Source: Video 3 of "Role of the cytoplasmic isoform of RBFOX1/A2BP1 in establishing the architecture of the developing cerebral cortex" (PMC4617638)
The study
The authors put plasmids into progenitor cells of the ventricular zone of mouse embryos by in utero electroporation, knock down Rbfox1-iso2 by RNAi, and test what this does to cortical neurons during development. Rbfox1 is a splicing regulator whose gene is linked to autism spectrum disorder.

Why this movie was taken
It is the control for the knockdown movie of the same region. Embryos (ICR mice) received an EGFP plasmid with the control pSuper vector, without the Rbfox1 RNAi sequence, at embryonic day 14.5; coronal cortical slices were prepared at E16.5 for time-lapse confocal imaging. Green is EGFP filling the electroporated cells and their progeny; unlabelled cells are not visible. The field is a narrow single panel in the cortical plate. A white arrowhead is overlaid; the paper does not explain it. There are 100 frames; frame interval and total duration are not stated, and there is no clock or scale bar in the frames shown.

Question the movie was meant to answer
How do control neurons in the cortical plate behave over time, in position, manner of any movement, and cell shape?

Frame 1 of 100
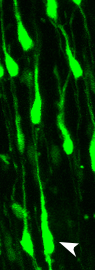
These are young excitatory neurons, most likely born around the E14.5 electroporation and destined for the upper layers, caught on their way through the cortical plate. EGFP fills each cell, so it outlines soma and processes but does not report Rbfox1 activity. Their polarity is already set: most somata are spindle- or teardrop-shaped, with a rounded rear and a single leading process tapering along a shared axis, presumably toward the pia. Several also trail a thin process behind, probably the future axon, as known for such cells (PMC5440592).

In other work, such bipolar neurons move by locomotion along radial glial fibres, which are unlabelled or not distinguishable here. The leading process extends, a swelling forms ahead of the nucleus, and microtubules, dynein and actomyosin bring the nucleus forward in steps (PMC5532600). With the empty pSuper vector, Rbfox1-iso2 should be intact, so this movie sets the normal pace and shape against which the knockdown is judged.

The neuron beside the arrowhead, deepest in the field with its neighbour, has a long leading process that is thick near the soma. That shape suits a migrating cell, though one frame cannot show movement. A thick process also lies directly behind its soma, but it could be its own trailing process or part of another cell on the same path. The more superficial neurons may be travelling, pausing or nearing their final position.

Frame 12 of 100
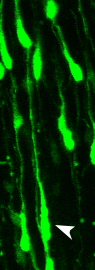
The neurons here are migrating by locomotion, in steps and out of phase with one another. The central neuron travels more than a soma length toward the pia while its more superficial neighbours barely move. Its advance starts slowly, is fastest around frames 5–7, then eases. As it goes, its soma narrows from a teardrop to a spindle, and a fine process, probably the axon, stays behind it.

The neuron at the arrowhead holds still at first while its proximal leading process swells, then moves its soma forward late in the interval. The bilobed neuron to its upper side has a similar bulge ahead of its soma but has hardly advanced. This order fits the known cycle, in which the centrosome enters a swelling and the nucleus is pulled and squeezed after it, though neither organelle is labelled.

The thick process behind the arrowed neuron proves to be at least partly the leading process of a second neuron, whose soma now appears to be arriving on nearly the same path.

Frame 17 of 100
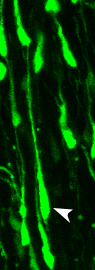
The arrowed neuron completes a nuclear step. Its soma advances roughly half its length toward the pia, taking up the swelling ahead of it as the lumpy outline becomes a smooth teardrop with a thin trailing process. The rear now tapers, as expected if actomyosin contraction behind the nucleus helps push it forward, though that is inferred. The arrowhead follows this soma, so it probably marks this cell.

A gap opens behind it, confirming that the follower is a separate neuron. The follower's soma is also advancing, and its leading process runs closely alongside the arrowed cell, consistent with a shared radial fibre.

The neighbouring deep neuron is at an earlier stage: a shoulder ahead of its soma becomes a distinct swelling beyond a narrow neck, while the soma barely moves. The bilobed neuron's forward bulge lengthens and thins, but its soma stays almost in place, so a swelling does not trigger a step at once. Meanwhile, a more superficial neuron that had been slow advances and narrows to a spindle.

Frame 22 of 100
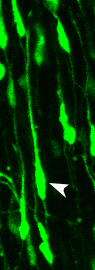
The arrowed neuron continues into another forward phase rather than pausing. Its soma advances about half its length at a fairly even pace, staying smooth and tapered at the rear. Its trailing process stretches out and puts forth a short side branch that appears by frame 20, lengthens in 21 and is mostly withdrawn by 22, probably an exploratory protrusion of the early axon.

The dim neuron above the neighbouring deep cell shows a much more abrupt step. Its small soma nearly holds still through frame 21 while the process ahead fills out, then by frame 22 the soma lies about a length ahead as a spindle. This fits stored tension releasing in rapid nucleokinesis. The superficial spindle that had just started to move gains more than half a soma length, mostly in frames 18–21, so it is in its own fast phase.

The follower forms a clear neck behind its own swelling but scarcely advances. In the neighbouring deep neuron the neck disappears as swelling and soma merge into one taper, with only a small gain at the rear. The bilobed cell remains almost stalled, its soma rounding up.

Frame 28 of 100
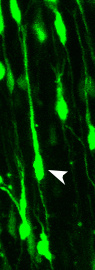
The bilobed neuron finally breaks its stall with a full nuclear step. Through frame 24 its rounded soma stays behind the narrow neck. By 25 the neck widens and the cell becomes one wedge, and in 26–27 the rear clears the old position, leaving a compact teardrop more than a soma length ahead by 28. This is what nuclear passage into the waiting swelling should look like, supporting a build-up of traction before release. As the soma arrives, the leading process shows several fine branches at its tip, probably exploring for its next adhesion.

The arrowed neuron is ending its forward run: its rear pulls up quickly, tapered in 23–24, then rounds and slows from 25. The soma shortens, trailing a longer, thin process.

The follower shows that a swelling can also subside: it shrinks back toward a rounding soma that gains little ground. The neighbouring deep neuron's soma holds still while a fresh swelling and neck form ahead, so its earlier merger was probably not a completed step.

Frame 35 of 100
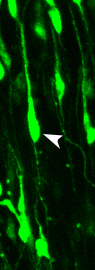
The arrowed neuron repeats its cycle of pause, swelling and step. Through frame 31 its soma creeps while a narrow neck separates it from a swelling in the leading process. By 33 the neck has gone and the soma has narrowed, and through 35 its rear moves up much faster, leaving an elongated teardrop. The fast phase again follows passage into the swelling, consistent with dynein pulling the nucleus and myosin contracting behind it. Its trailing process lengthens into a fine, beaded thread.

The bilobed neuron makes another step, mostly between 31 and 33, and becomes a spindle whose leading process reaches the next neuron. The bend in its trailing process stays almost in place as the soma leaves, so the process, probably the axon, seems anchored and is lengthened by the departing cell body.

The follower's swelling has subsided and its blocky soma stays put. The neighbouring deep neuron keeps a distinct swelling and neck without moving its soma, so it remains poised rather than stepping.

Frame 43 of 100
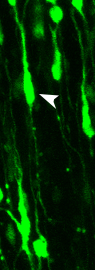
The arrowed neuron now shows that one run can hold several short nuclear advances. Its soma gains almost a length toward the pia, but unevenly: fast to frame 37, nearly stopped through 41, then quick again, especially between 42 and 43. No distinct swelling and neck reappear before the second burst, so a pause this brief may reflect actomyosin contraction relaxing and re-engaging rather than a full new cycle. A small bud at its rear from frame 38 stays almost in place on the trailing process as the soma leaves, suggesting that this process is anchored and lengthening.

The bilobed neuron gains about half of its ground by 38, its rear turning blunt, then advances more slowly behind a thick proximal leading process.

The poised neighbouring deep neuron begins to yield: swelling, neck and soma merge into a long, narrow body, while a slanting process that meets it beside the neck thins; whether that process is its own is unclear. Its nucleus may be entering the neck, though an earlier merger proved false. The neuron on the far side of the bilobed cell also elongates forward, with little gain at its rear. The follower's soma remains stalled.

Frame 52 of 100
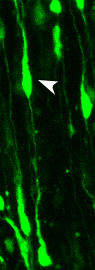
The upper neurons keep advancing in steps while axons carry material and growth cones the opposite way. The neuron on the far side of the bilobed cell takes most of its step by about frame 46: its lagging, hooked rear pulls up and the long body shortens to a spindle, then slows, consistent with rear contraction. The bilobed cell advances more steadily and thins to a rod.

A fine process with a swollen tip extends away from the pia by about two compact soma lengths from frame 44 to 52, probably an axon led by a growth cone. Its shaft passes alongside the bilobed soma and reaches the base of the round neuron superficial to it, the likelier parent. Separately, a swelling runs along the bilobed cell's own bent trailing process, away from the pia, from about 45 to 50; this process was already there, so the swelling travels along it rather than leading it.

The arrowed neuron mostly pauses, broadening with a shoulder at its front that smooths by 52. The follower's soma slips slightly deeper, partly because the tissue around it shifts the same way, and becomes a teardrop as its leading process thickens.

When a gap opens behind the neighbouring deep neuron by 49, the slanting process stays with a deeper profile, so it probably belongs to another cell.

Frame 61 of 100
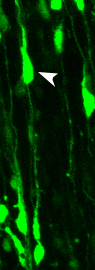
The migrating neurons are mostly between steps, while the axon beside them grows much faster than any soma moves. The arrowed neuron creeps about half a soma length toward the pia without a distinct swelling-and-neck phase. Its soma broadens and its rear turns blunt, so slow traction continues without an abrupt nuclear translocation. The bilobed cell shortens mainly by drawing up its rear, while the neuron on its far side widens almost in place.

The follower is re-arming its cycle: its thickened leading process becomes a discrete, elongated swelling by frame 57, and the neck behind it narrows as the soma rounds, with little advance.

The neighbouring deep neuron bulges back into a teardrop with its rear almost unmoved, so its latest merger gave little advance. A dimmer profile rounds up beside its leading process from about frame 57, probably a second cell overlapping it.

The growth-cone-like tip runs away from the pia until about frame 57, then falters and shows little further net extension, probably exploring. Its shaft now overlaps the bilobed cell's rear, but it had earlier passed alongside that soma, so the overlap does not make the bilobed cell its parent.

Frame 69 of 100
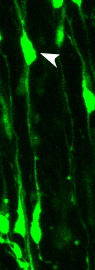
The follower at last completes the step it had been preparing. At frame 62 its round soma still sits behind a tight neck; by 64 the neck is gone and the rear has jumped forward by most of a soma length, leaving a fine trailing process. It then slows, as expected if the nucleus has been pulled into the swelling and tension released.

The dim profile on the neighbouring deep cell's leading process, not the dim neuron that stepped there much earlier, elongates after frame 63. If tracked correctly, it is a neuron that runs more than two soma lengths toward the pia along nearby processes, far outpacing the others.

The arrowed neuron advances steadily without a distinct swelling and neck. Its soma shortens and broadens, and its trailing process thickens near the base. Continuous gliding may be replacing large nuclear steps, though this is not yet terminal arrest.

The bilobed cell and its far-side neighbour gain little, and the neighbouring deep neuron stays put. From about frame 66, an axon-like swelling travels away from the pia along the earlier process, perhaps a second growth cone following it.

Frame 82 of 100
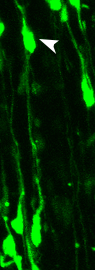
Soma movement slows in most cells here while axon growth stays fast. The arrowed neuron creeps about a third of its soma length toward the pia, with no distinct swelling and neck. Its trailing process carries a swelling away from the pia until it overlaps the follower's leading process, probably its axon extending. The second growth cone does follow the earlier path: it runs about two soma lengths by frame 75, then leaves the field, its shaft remaining.

The bilobed cell steps nearly a soma length, mostly by frame 73, then almost stops. The follower's forward swelling subsides and its body broadens in place, so it is between steps. Its fine trailing process bends sharply sideways and lengthens around frames 70–72, but this arm is gone by 77, probably a withdrawn exploratory turn of the early axon.

The neighbouring deep neuron draws up its rear slightly between frames 75 and 78 and bulges sideways, perhaps redistributing its soma under contraction. From about frame 75 the round edge neuron moves deeper by about a soma length, and its process toward the pia stretches thin from a fixed bead. This suggests lost rear traction or reorientation; a particle beside it barely moves, which argues against tissue drift.

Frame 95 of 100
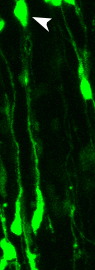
The arrowed neuron resumes brisk locomotion, so its earlier slow creep was a pause between runs rather than the start of arrest. Its rear advances about its own compact length toward the pia. From about frame 86 soma and proximal leading process merge into a long rod while the rear keeps pulling up, and by 95 the body looks compact and broad again, although its front is leaving view. This suggests the nucleus passed into a widened leading process without a tight neck forming. Behind it, fine strands separate into a small loop, perhaps its thin trailing process beside branches of the follower's leading process.

The follower gains about half a soma length slowly, its rear tapering as its leading process thickens. From 91 to 95 a bright bead on the shared track shifts toward the pia, possibly the follower's leading process extending, though overlap leaves its owner uncertain.

The neuron at the far edge, the far-side neighbour now just deeper than the arrowed cell, advances slightly, then forms a swelling and neck, so it is poised. The neighbouring deep neuron loses its sideways bulge without advancing. A swelling that enters a nearby fine process at 94 moves toward the pia, so it may be a leading-process tip rather than an axon.

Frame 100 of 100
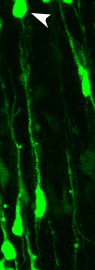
The follower completes a nuclear step as the arrowed neuron's run eases. In the follower, the rear moves up most between frames 96 and 98 while the front of the body gains less, so the bent, elongated cell becomes compact. A thick tail left behind thins to a fine process by 100. This suggests that the nucleus moved into the already widened proximal leading process, probably with rear actomyosin contraction.

The arrowed neuron's rear also pulls up, then rounds and slows from about 97, with its front now out of view. The far-edge neuron slims and gains slightly at its rear, its swelling and soma still distinct, while the neighbouring deep neuron stays put but has a short side branch on the process above it.

Fine processes extend in both directions: a tip runs about a soma length away from the pia, probably an axon, while another swelling travels more than two soma lengths toward the pia past a stationary bead, perhaps a leading process from a deeper cell. These control neurons end still bipolar and migrating intermittently, without clear terminal arrest.

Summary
Young excitatory neurons migrate through the cortical plate by locomotion. The leading process extends toward the presumed pia, a swelling often forms ahead of the soma, and the soma then moves into it while a thin trailing process, probably the axon, stays behind. Dynein pulling and actomyosin contraction are known from other work (PMC5532600) but are not labelled here. The arrowed neuron travels six or seven of its elongated body lengths, about nine when compact. It covers nearly two thirds of this by frame 43, with fast phases after its swelling is taken up (frames 12–17 and 31–37), then slows, with a late burst (86–95). Its neighbours are out of step with it. The bilobed cell stalls until about frame 24, then advances repeatedly. The follower stays put until its jump at 62–64 and steps again at 96–98. The neighbouring deep neuron forms swellings but gains little ground. Meanwhile, probable growth cones run away from the pia (44–57 and 66–75), and another swelling runs down the bilobed cell's trailing process (45–50), so axons grow while somata migrate.

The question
Control neurons mostly move toward the pia, intermittently and asynchronously. They stay bipolar, with somata cycling between teardrop, spindle and compact forms and a single main leading process. Frames 1, 22, 43, 69 and 100 show the arrowed cell's net advance; frames 24–28 and 62–64 show single steps best. Not every cell progresses: the neighbouring deep neuron gains less than one soma length, most of it by frame 20, and a round edge neuron moves deeper (75–82). Small particles in the deeper tissue shift away from the pia by about one to two soma lengths, mostly before frame 75, so the tissue probably moves too, and positions in the field somewhat understate advance. The movie answers manner and shape clearly, but position and speed only partly. Without a clock, scale bar or visible layer boundaries, neither true speed nor arrival can be judged, few cells are followed, and some overlap. Any effect of Rbfox1-iso2 needs the knockdown movie.

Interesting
1. A swelling does not commit a neuron to step. The follower's subsides (22–35), and the neighbouring deep neuron's mergers yield little lasting advance. Nuclear entry or rear contraction may be a separate checkpoint; in other cortical neurons, blocking dynein leaves the swelling but impairs nuclear movement (PMC5532600). I am confident of the shapes, less so of the cause. Test: label centrosome, nucleus and myosin II, then locally inhibit myosin.

2. The arrowed neuron moves both in neck-and-step cycles and, from about frame 41, mostly without a tight neck. Adhesion, tissue crowding or nearness to its target may change the mode. Moderately sure, from one cell. Test: track many cells with nuclear and layer markers, and measure neck width against depth.

3. Two probable growth cones follow the same path away from the pia, faster than somata move on average. The first seems to come from the round neuron superficial to the bilobed cell. Later axons may use earlier ones as guides. The shared path is fairly clear; axon identity and parentage are less so. Test: sparse multicolour labelling with an axon marker, and laser cutting of the first axon.

